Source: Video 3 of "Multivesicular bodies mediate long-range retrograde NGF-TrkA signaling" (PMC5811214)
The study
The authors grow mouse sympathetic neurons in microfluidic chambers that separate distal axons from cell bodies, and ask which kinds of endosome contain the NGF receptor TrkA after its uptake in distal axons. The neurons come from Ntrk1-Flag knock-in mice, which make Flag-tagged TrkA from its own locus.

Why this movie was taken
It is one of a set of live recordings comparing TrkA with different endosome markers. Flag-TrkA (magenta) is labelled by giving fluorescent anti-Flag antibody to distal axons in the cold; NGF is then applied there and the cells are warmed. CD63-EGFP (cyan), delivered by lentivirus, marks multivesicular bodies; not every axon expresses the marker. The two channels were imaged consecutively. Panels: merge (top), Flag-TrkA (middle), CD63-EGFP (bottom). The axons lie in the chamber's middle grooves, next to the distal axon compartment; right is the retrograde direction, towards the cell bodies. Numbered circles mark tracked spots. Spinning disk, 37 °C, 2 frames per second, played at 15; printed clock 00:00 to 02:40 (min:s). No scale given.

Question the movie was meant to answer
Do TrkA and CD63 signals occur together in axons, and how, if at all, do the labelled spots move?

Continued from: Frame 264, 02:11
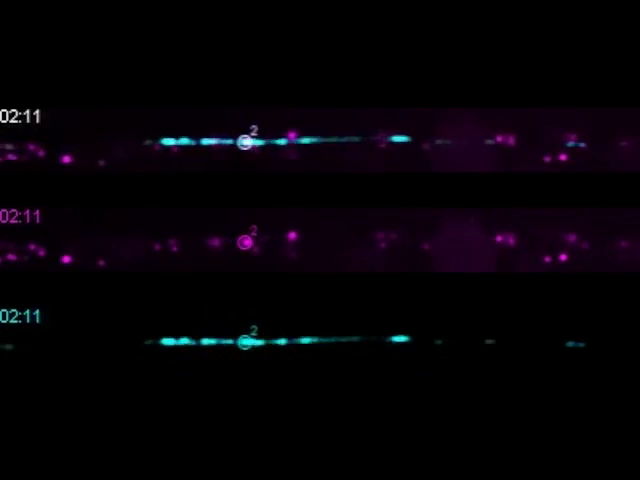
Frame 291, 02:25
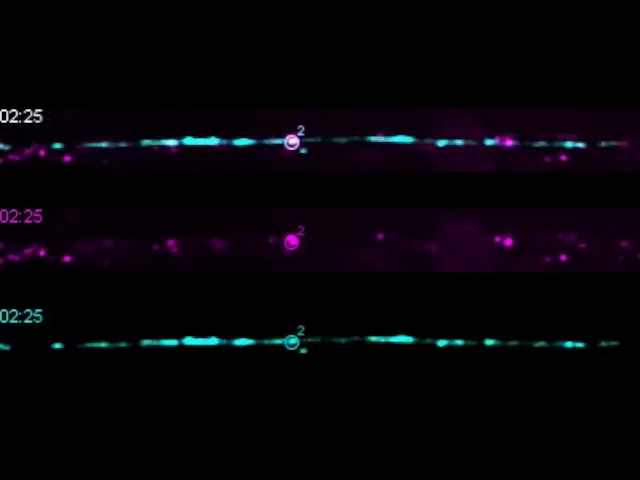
The carrier tracked as spot 2 moves back and forth before resuming retrograde transport. It advances by about 02:13, slips back distally by 02:15 and stays until 02:18, while nearby TrkA puncta hold still, so this is not whole-field drift. Opposing kinesin or recoil after dynein detached could produce the slip. It then runs steadily, passing the faint TrkA punctum just ahead, and by 02:25 coincides with the bright stationary TrkA beside the line. The TrkA brightening there is probably overlap, not added receptor.

The strongest CD63 compartment stays behind as spot 2 leaves, and weaker CD63 lies under its TrkA at 02:23 and 02:25. That fits a small shared multivesicular body separating from a larger neighbour, although a CD63 spot already ahead contributes to the overlap at 02:23. Distally, CD63 compartments close up retrogradely without clear bright TrkA.

At 02:25 CD63 brightens along the whole line and gaps fill, probably from focus or a recording gap, so newly visible compartments need not be new arrivals.

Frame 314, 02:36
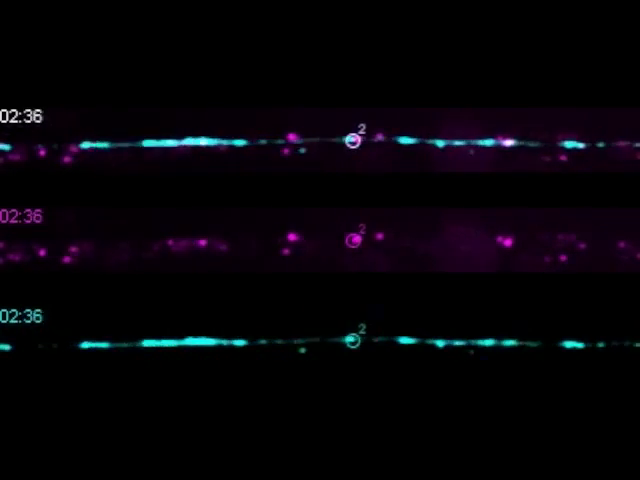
The carrier tracked as spot 2 now gives its clearest evidence that TrkA travels in a CD63-positive compartment, probably a multivesicular body. By 02:27 its TrkA separates from the bright TrkA punctum that stays put, confirming that the 02:25 brightening was overlap. It creeps until about 02:30, advances slightly by 02:32, then runs fast retrogradely to 02:36 across a stretch with little other CD63, accompanied by a small CD63 spot. TrkA and CD63 coincide during the near-stall, whereas TrkA leads slightly at 02:32 and 02:36. Sequential imaging of one moving organelle could produce this offset, although closely paired carriers remain possible. The acceleration suggests stronger net dynein pull or release from a tether.

Distally, a TrkA punctum runs into another within the dense CD63 stretch by 02:32, and bright TrkA lies further retrograde by 02:36, but crowding prevents CD63 matching. A CD63 spot without clear TrkA also joins that stretch distally. Proximally, CD63 comes to overlap stationary TrkA, again without co-movement.

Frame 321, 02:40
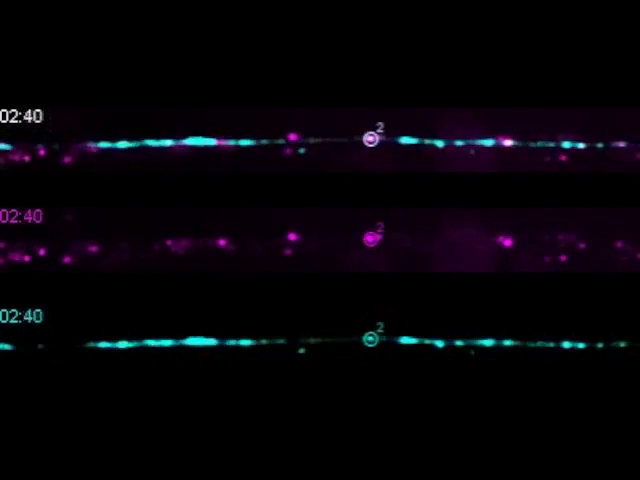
The carrier tracked as spot 2 ends the recording with TrkA and CD63 still together, strengthening the case for receptor transport in a multivesicular body. It runs retrogradely by 02:37, leaves faint CD63 behind and reaches the TrkA punctum just ahead. It edges forward by 02:38, nearly stalls, then slips slightly distally by 02:40. Both markers coincide during the stall, supporting sequential imaging as the cause of the earlier offset. Overlap with the second TrkA punctum probably contributes to the brightness, and other puncta also jump at 02:37, so a recording gap may exaggerate the run.

Distally, one TrkA punctum leaves its stationary neighbour. Another advances through the dense stretch until it lies between bright CD63 compartments, so its association stays unclear. The faint CD63 behind spot 2 may move distally after 02:38, perhaps by kinesin.

Overall, some TrkA appears to travel retrogradely with CD63, intermittently, but the movie cannot show whether receptors lie inside the vesicles or are signalling.

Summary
Sympathetic axons take up NGF-bound TrkA distally, and dynein is known to carry signalling endosomes to the cell body. Here, several TrkA puncta moved retrogradely in runs and pauses, while others kept their places from 00:00 to 02:40.

Carrier 1 entered the CD63-rich stretch by 00:20, left it by 00:30 and crossed a sparse stretch with CD63 by 00:42. It passed stationary TrkA around 00:50, but its identity became uncertain after 01:05.

Carrier 2 appeared by 01:03, separated with CD63 from a neighbouring compartment by 01:14, then nearly stalled in crowded axon from about 01:30. It slipped distally at 02:15, then ran across sparse axon by 02:36, ending with both markers together at 02:40. A third, untracked carrier moved distally and back with both markers between 01:32 and 01:42.

CD63 compartments without clear TrkA moved both ways: some retrogradely into clusters, others distally (00:45 to 00:50, 01:17 to 01:20, 01:57 to 02:02). Line-wide CD63 dimming and brightening was probably due to focus. Some TrkA therefore probably travels in multivesicular bodies, with net retrograde movement set by dynein against opposing pull.

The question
The movie answers this partly. TrkA and CD63 do occur together, and some shared spots move, mostly retrogradely, discontinuously and occasionally backward. The best evidence is co-movement where the signals can be resolved: carrier 1 from 00:31 to 00:42, carrier 2 from 01:11 to 01:14 and 02:30 to 02:40, and the third carrier's shared reversal. Overlap inside dense CD63, as at 00:00 or 01:48, or on standing puncta, as at 00:20, proves little.

So few carriers cannot give the fraction of TrkA in multivesicular bodies. TrkA lacking CD63 may lie in non-expressing axons, and sequential channels can offset moving signals. The movie also cannot show whether receptors occupy limiting membrane or intralumenal vesicles, whether they signal, or whether they reach cell bodies.

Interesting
1. Bright TrkA puncta stay put while carriers pass them (00:30, 00:50, 02:27). They may be endosomes tethered or lacking active motors, or may lie in neighbouring axons. Their immobility is clear; its cause is not. Labelling single axons and imaging dynein with Rab5 or Rab7 would test this.

2. Shared carriers reverse: the third from 01:32 to 01:42, and carrier 2 around 01:20 and 02:15. CD63 compartments without TrkA run distally for longer distances. I am confident of these reversals, because nearby puncta held still, but not of the mechanism. Opposing kinesin is likely, since dynein and kinesin on one vesicle can reverse without regulators in purified systems (PMC10662051); elastic recoil could explain short slips. Faster simultaneous two-channel tracking with acute kinesin or dynein inhibition would separate these, and would show whether TrkA cargo biases a compartment towards dynein.

3. CD63 compartments cluster in stretches beside a sparse gap, which carriers cross (00:42, 01:14, 02:36). Local microtubule ends, swellings or tethers could slow traffic. Clustering is clear, but fixed pause sites are only a guess, since the gap was CD63-rich at 00:00. Longer kymographs with microtubule labelling, followed by electron microscopy of the same axon, would test whether pauses recur there.

